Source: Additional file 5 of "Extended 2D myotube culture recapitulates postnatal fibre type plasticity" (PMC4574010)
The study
The authors isolate muscle satellite cells (myoblasts) from the longissimus dorsi (LD, a back muscle) of 4 to 6 week old Large White-cross pigs, grow them in two dimensions on a surface coated with Maxgel and rat collagen, and switch them to differentiation medium so that they can fuse into multinucleated myotubes. They test how coating and medium affect the cultures over several weeks.

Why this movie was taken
It is the latest time point in a set of five movies of living cultures, at 4, 8, 9, 27 and 60 days of differentiation. This one shows myotubes at day 60 in DM1 (high-glucose DMEM with 0.4 % Ultroser G, a serum replacement). No nerve cells are present. The view is a single greyscale transmitted-light field with black bars at the sides; no fluorescent marker is mentioned or visible. Frame interval, playback speed and scale are not given, and no clock is printed. Many frames are repeats.

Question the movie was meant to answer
What do myotubes look like and how do they behave, if they change at all, at this age in this medium?

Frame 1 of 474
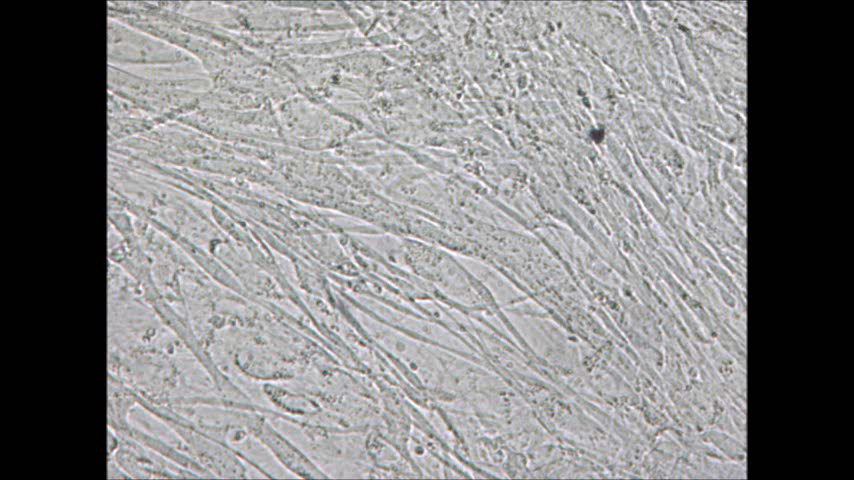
Pig satellite cells, the stem cells of muscle, have left the cell cycle and fused end to end and side by side into myotubes, long syncytia in which many nuclei share one cytoplasm. In maturing myotubes generally, actin and myosin assemble into sarcomeres, and depolarisation of the membrane releases calcium from the sarcoplasmic reticulum to make them shorten. Without a nerve, any twitching here would have to arise within the muscle cells themselves, from spontaneous depolarisation or calcium release. The movie therefore tests whether myotubes kept for 60 days in low-serum-replacement medium still hold together, stay attached and remain excitable.

At this moment the culture persists as a dense, attached sheet. Long, slender myotubes run roughly parallel in bundles, some crossing or apparently branching, an alignment that probably reflects guidance by neighbouring cells and matrix. Broad, flat, granular areas lie between them; these could be spread myotubes or unfused cells such as fibroblasts, which transmitted light cannot separate. Scattered granules and vesicles may be lipid droplets, lysosomes or remnants of dead cells, so some degeneration is possible alongside survival. Neither striations nor individual nuclei can be resolved with confidence, and one still frame cannot show whether any myotube contracts.

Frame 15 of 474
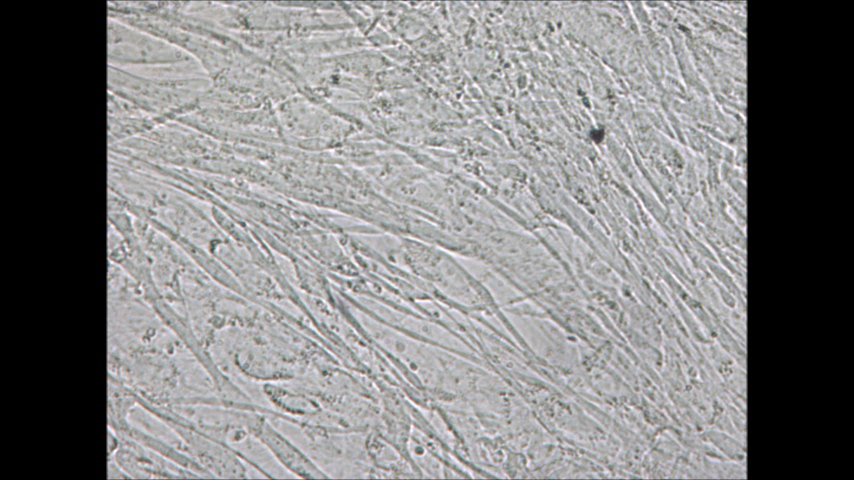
One broad myotube has probably begun to twitch, and a second granular area twitches at the same moment. The broad cell's granules are sharp and still until the latest frame, when those along its middle and far stretch smear into short streaks and its lower edge softens. The second area lies beyond its tapered end, across the bundle of parallel myotubes; its granules and strands also blur. More distant slender myotubes stay crisp, so neither a stage shift nor a general loss of focus explains this.

The granules are probably being carried by shortening cytoplasm faster than the camera can freeze them, as myofibrils pull after calcium release. With no nerve present, the trigger presumably arose in the muscle cells themselves. This supports reading both areas as spread myotubes rather than unfused cells.

The second area moves in a different direction and the material between moves less, so it is probably contracting rather than being towed. The two could be branches of one syncytium, electrically coupled cells, or cells that fired together by chance. Whether they relax and repeat, as a twitch should, is not yet shown.

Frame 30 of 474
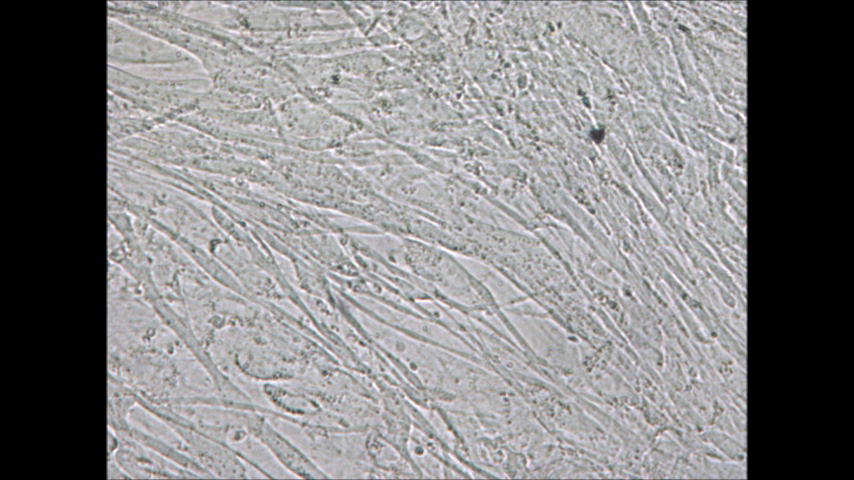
The broad myotube has stopped moving and has probably relaxed, and the second granular area beyond its tapered end has settled with it. The broad cell's cytoplasm was still streaked early in the interval, but by the end its granules are separate, sharp dots again and its lower edge is crisp. The second area's granules and strands also return to their earlier layout, so the two share both the start and the end of the twitch as far as the sampling shows. This recovery strengthens the twitch reading, since degeneration would not be expected to reverse.

In skeletal muscle, relaxation follows when SERCA pumps return calcium to the sarcoplasmic reticulum, crossbridges detach, and elastic elements such as titin, with the cell's anchorage, restore length. The same is probably happening here. The dark granule at the broad cell's far tip, drawn toward the cell's middle during the twitch, is back in place, so its attachments behave elastically and have not given way. Repeated frames prevent timing the twitch, and a second one is still needed to show rhythmic activity.

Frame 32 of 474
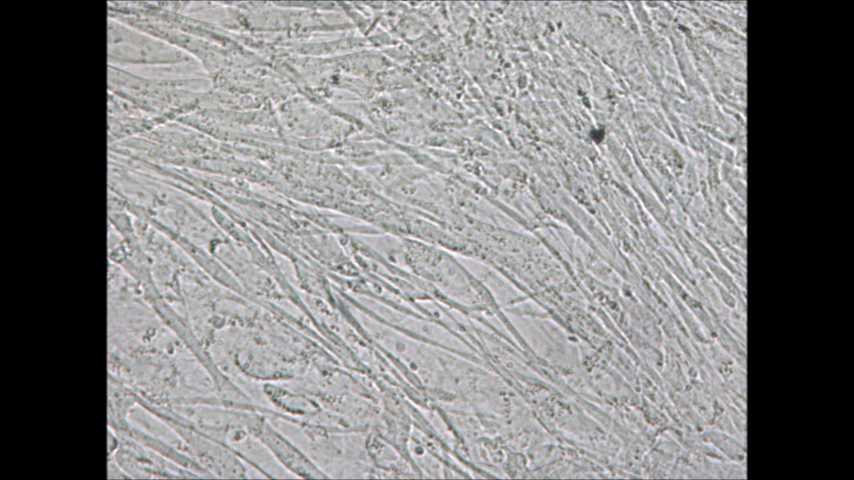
The muscle cells are seen at the same resting moment as before: the broad myotube and the second granular area are relaxed, with no detectable change. This interval lies within a single held picture, so it neither extends the pause nor shows that a new twitch failed to come. The resting state itself fits low cytosolic calcium and detached crossbridges.

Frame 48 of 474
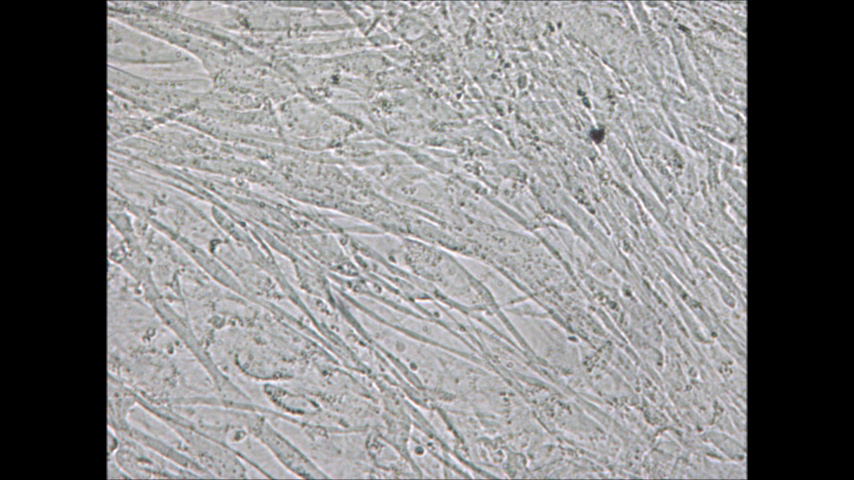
The broad myotube and the second granular area beyond its tapered end remain quiet. The interval adds one new view, and in it granules, edges and strands keep the positions they had just after the twitch. The slender myotubes in the neighbouring bundle hold their course and attachments.

The cells are therefore at rest in two successive views, which argues against continuous twitching. Probably their membranes or calcium stores sit below the threshold for another spontaneous release, although a brief twitch between the sampled views could be missed, and repeated frames prevent giving the pause a duration.

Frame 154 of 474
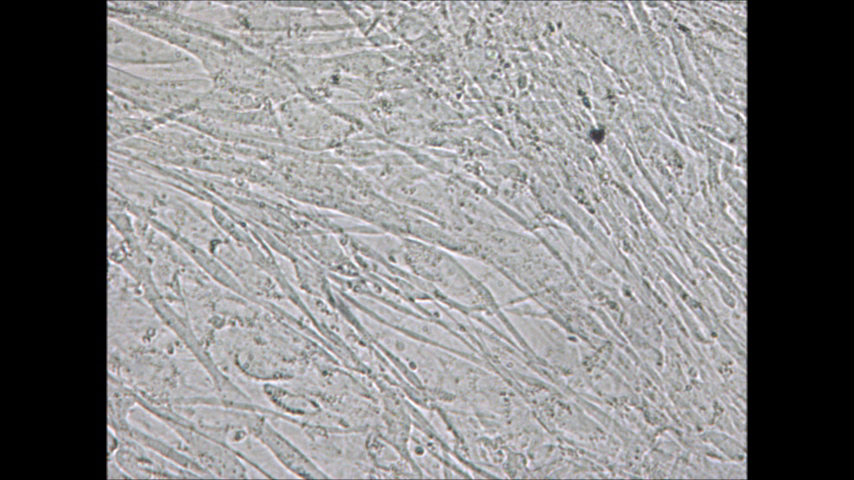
The broad myotube is contracting repeatedly, which gives the second twitch the earlier notes lacked. Two full twitches come and go, and in the latest frame its granules and lower edge are softening again, partly, probably in another. Each time it returns to nearly the same resting layout, so a held contraction is an unlikely explanation for the earlier quiet.

The second granular area twitches in the same views every time, which makes chance coincidence unlikely. Rat myotubes cultured without neurons also fire spontaneous action potentials, often together across a culture, and incomplete fusion or electrical coupling was proposed as the reason (PMC5095645). A shared membrane trigger is therefore probable here, through coupling or through a branch joined outside the view, though calcium leaking from the stores could also start it.

The slender neighbours respond by position. Those touching the broad cell are tugged toward its tapered end, and the tug fades with distance, as passive towing would. Distant ones stay still, so not every myotube joins in.

Cells that shorten and recover this often must probably still have working myofibrils and refilling calcium stores. No tearing or detachment appears. Repeated frames prevent giving a twitch rate.

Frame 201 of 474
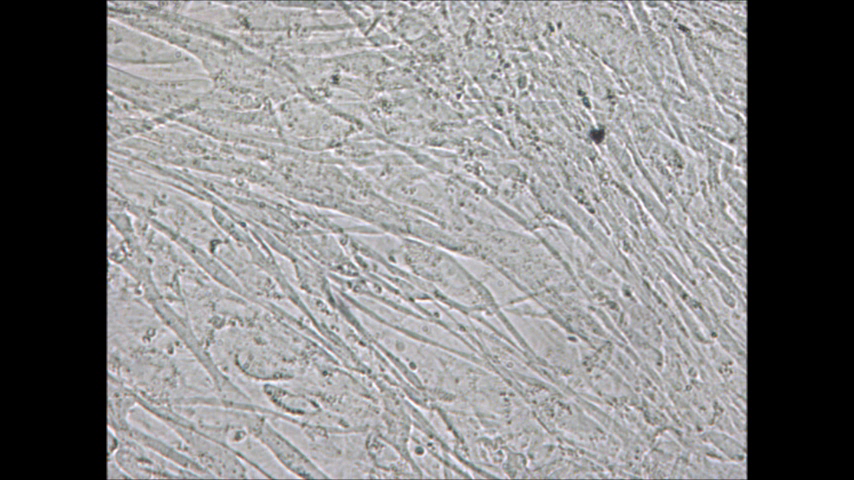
The broad myotube is still cycling between contraction and rest, and its condition has not visibly changed. Its granules start blurred, settle into separate dots along the same middle and far stretch, then blur again by the end. The blur is milder than in the earlier twitches and lasts through two successive views, stronger in the second; this fits one brief twitch divided between two exposures better than a weaker, longer contraction.

The second granular area shows the same partial blur in the same views, so the two areas contract together to within much less than one sampling step. That makes a shared trigger more likely.

The material at and just beyond the broad cell's far end is drawn toward the cell's middle and then returns. This end is therefore held by a yielding attachment, probably adhesions to matrix and neighbours that stretch under the pull. Repeated recovery needs ATP, both to detach crossbridges and to pump calcium back into its stores, so these 60-day-old cells are probably still meeting that demand. No lasting shortening or tearing appears.

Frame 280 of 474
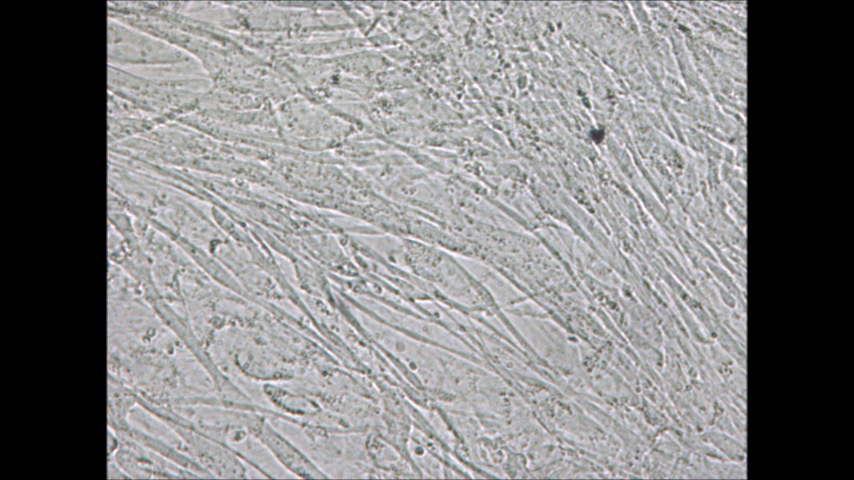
The broad myotube keeps contracting and relaxing, with no visible sign that it is tiring or being damaged. It finishes a twitch that again shows as mild blur in two successive views, rests, then smears strongly in a single view and ends at rest with its granules and lower edge nearly back in their earlier layout. The stronger smear probably means one exposure caught the whole twitch, so it does not show a stronger contraction. In fatiguing muscle generally, calcium release falls and relaxation slows; neither is evident, though blur does not measure force and the sampling hides relaxation speed.

The second granular area twitches in both of the same episodes. Within the broad cell, the middle moves most, toward the tapered end, while the tapered stretch moves less in the same direction and the slender bundle beside it barely moves. The length between the tapered stretch and the middle therefore shortens, probably where myofibrils are pulling hardest. The smaller movement of the tapered stretch could reflect firm anchorage or fewer myofibrils rather than absent activation. Slender myotubes touching the cell are towed along, and those farther away stay still.

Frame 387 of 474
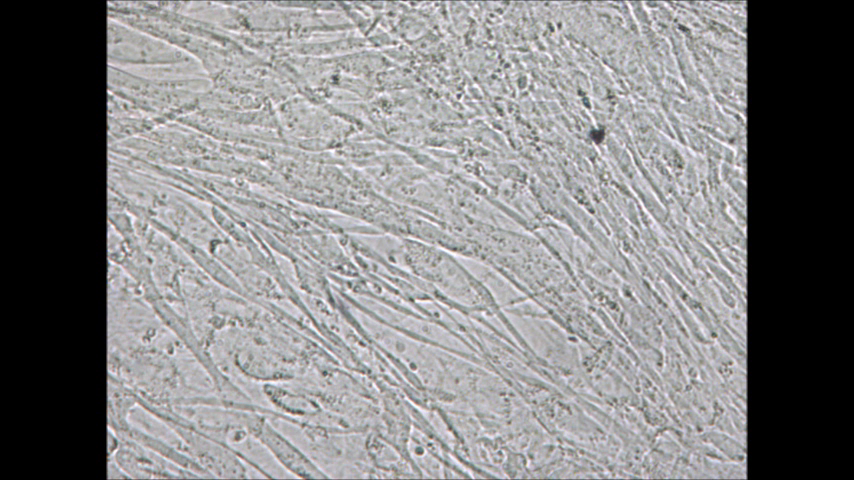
The broad myotube is still twitching in discrete cycles, and its resting state has not visibly changed over many of them. Its granules smear along the middle and far stretch, sharpen in the next view, stay still, then smear again over the same area and settle once more. The mostly quiet cycle fits single twitches with relaxation between them better than a sustained, tetanus-like contraction, although the sampling distorts the timing.

The second granular area smears in exactly the same two views and rests in the others, even though the first pause is somewhat longer than the second. Two independent pacemakers would be expected to drift apart, so a common trigger is probable, either one syncytium with branches or coupled cells.

The similar extent of the two smears suggests that each trigger recruits much the same set of myofibrils. The pause is probably when calcium stores refill and the membrane or release channels recover. The granules and lower edge return almost to their earlier layout, so neither lasting shortening nor detachment has accumulated. Adjoining slender cells are pulled and released with each twitch, while distant ones show no recruitment.

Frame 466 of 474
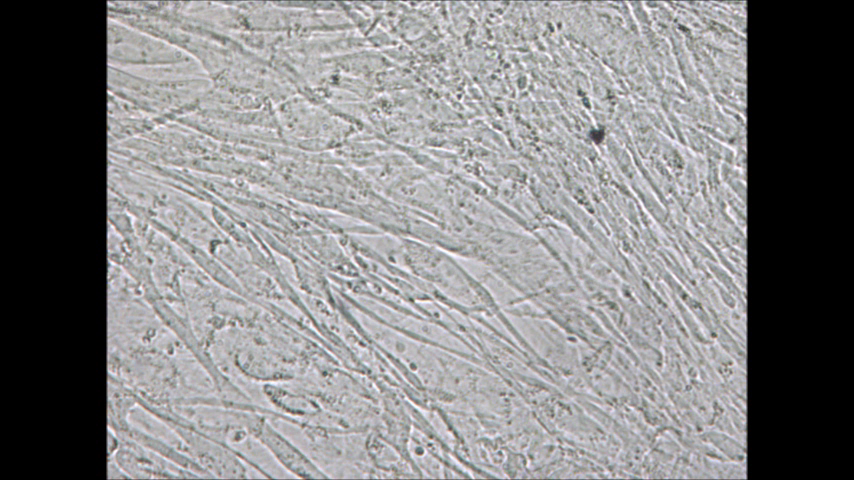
The broad myotube is still twitching as the movie nears its end, and is caught in mid-contraction. After a quiet spell its granules soften faintly, smear clearly in the following view, sharpen into nearly the same resting layout, then smear again. Only one resting view separates these two twitches, the shortest pause so far, so the rhythm is not fixed; sparse sampling leaves the size of the change uncertain. The faint and clear smears probably share one twitch, so the fuller smear at the end does not show a stronger contraction.

The second granular area follows the same sequence, including the faint start and the early repeat, which strengthens the case for a common trigger.

The broad cell's middle slides toward its tapered end, and its bowed lower edge moves inward, toward the concave side of the bow, as expected if a curved cell partly straightens when it shortens. The dark granule near the far tip is carried the same way, so this end yields rather than being rigidly anchored.

At day 60 in DM1, then, at least two muscle areas contract and relax together without a nerve and stay attached. Distant slender myotubes remain still, so this cannot be extended to the whole culture.

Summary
Fused pig myotubes shorten when calcium released from the sarcoplasmic reticulum lets myosin pull on actin, and relax when the calcium is pumped back. At day 60 a dense, attached sheet of aligned myotubes persists, and at least two areas in it contract repeatedly without a nerve: one broad, granular myotube and a second granular area beyond its tapered end. They move in the same views every time. Ten twitches occur, starting near frames 15, 62, 108, 154, 200, 262, 324, 370, 416 to 432, and 462, the last running to the end. Three of them (154, 200 and 416 to 432) spread over two views as partial blur, which fits one brief twitch divided between exposures. During each, the broad cell's middle slides toward its tapered end, its far tip is drawn the same way, and adjoining slender cells are towed; distant ones stay still. After each completed twitch the layout returns nearly to rest. The trigger is probably spontaneous depolarisation or calcium release within the muscle cells. Each view is held for about 15 frames, so true rate and duration are unknown.

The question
The movie answers the question partly. At day 60 in DM1, myotubes are long, slender or broad, largely parallel and attached, with granules and vesicles among them but no resolvable striations. Some still contract and relax: compare rest at frames 1, 30 and 280 with smeared cytoplasm at 15, 324 and 466, in both active areas. No tearing, detachment or lasting shortening appears. Contraction is also seen in the study's separate DM1 movies at days 4 and 27, so it is not peculiar to old cultures. One field cannot show what fraction of myotubes contract, and without a scale, true timing, a medium comparison at this age or force measurement, the movie cannot show how fast, how strongly, or whether DM1 is responsible.

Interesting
1. The two active areas twitch together in all ten episodes, and the partial twitches are divided between views in much the same proportion in both. They may be branches of one syncytium joined outside the view, or coupled cells; incomplete fusion and coupling were proposed for synchronous firing in rat myotubes (PMC5095645). In the study's day 4 DM1 movie, by contrast, two active areas move at different rates, so coupling could increase with age, though one field each cannot show it. I am confident of the synchrony, not its cause. Calcium imaging with dye transfer and a gap-junction blocker would test it.

2. Twitches recur mostly every 46 to 62 frames, but the last comes after about 30 to 46. This could reflect a pacemaker-like membrane or a store-refilling cycle with variable pauses. Confidence is low to moderate, because sparse sampling can distort a rhythm. Fast imaging with a calcium dye, plus tetrodotoxin to block sodium channels or ryanodine to block store release, would test it.

3. The broad cell's movement is greatest in its middle and falls toward the tapered stretch, while the far tip is drawn inward and springs back. Shortening is therefore probably strongest between the tapered stretch and the middle, with the far end on a yielding attachment. Confidence is moderate, since the blurred views give only an average displacement. Traction-force mapping and sarcomeric α-actinin staining of the same cell would test it.

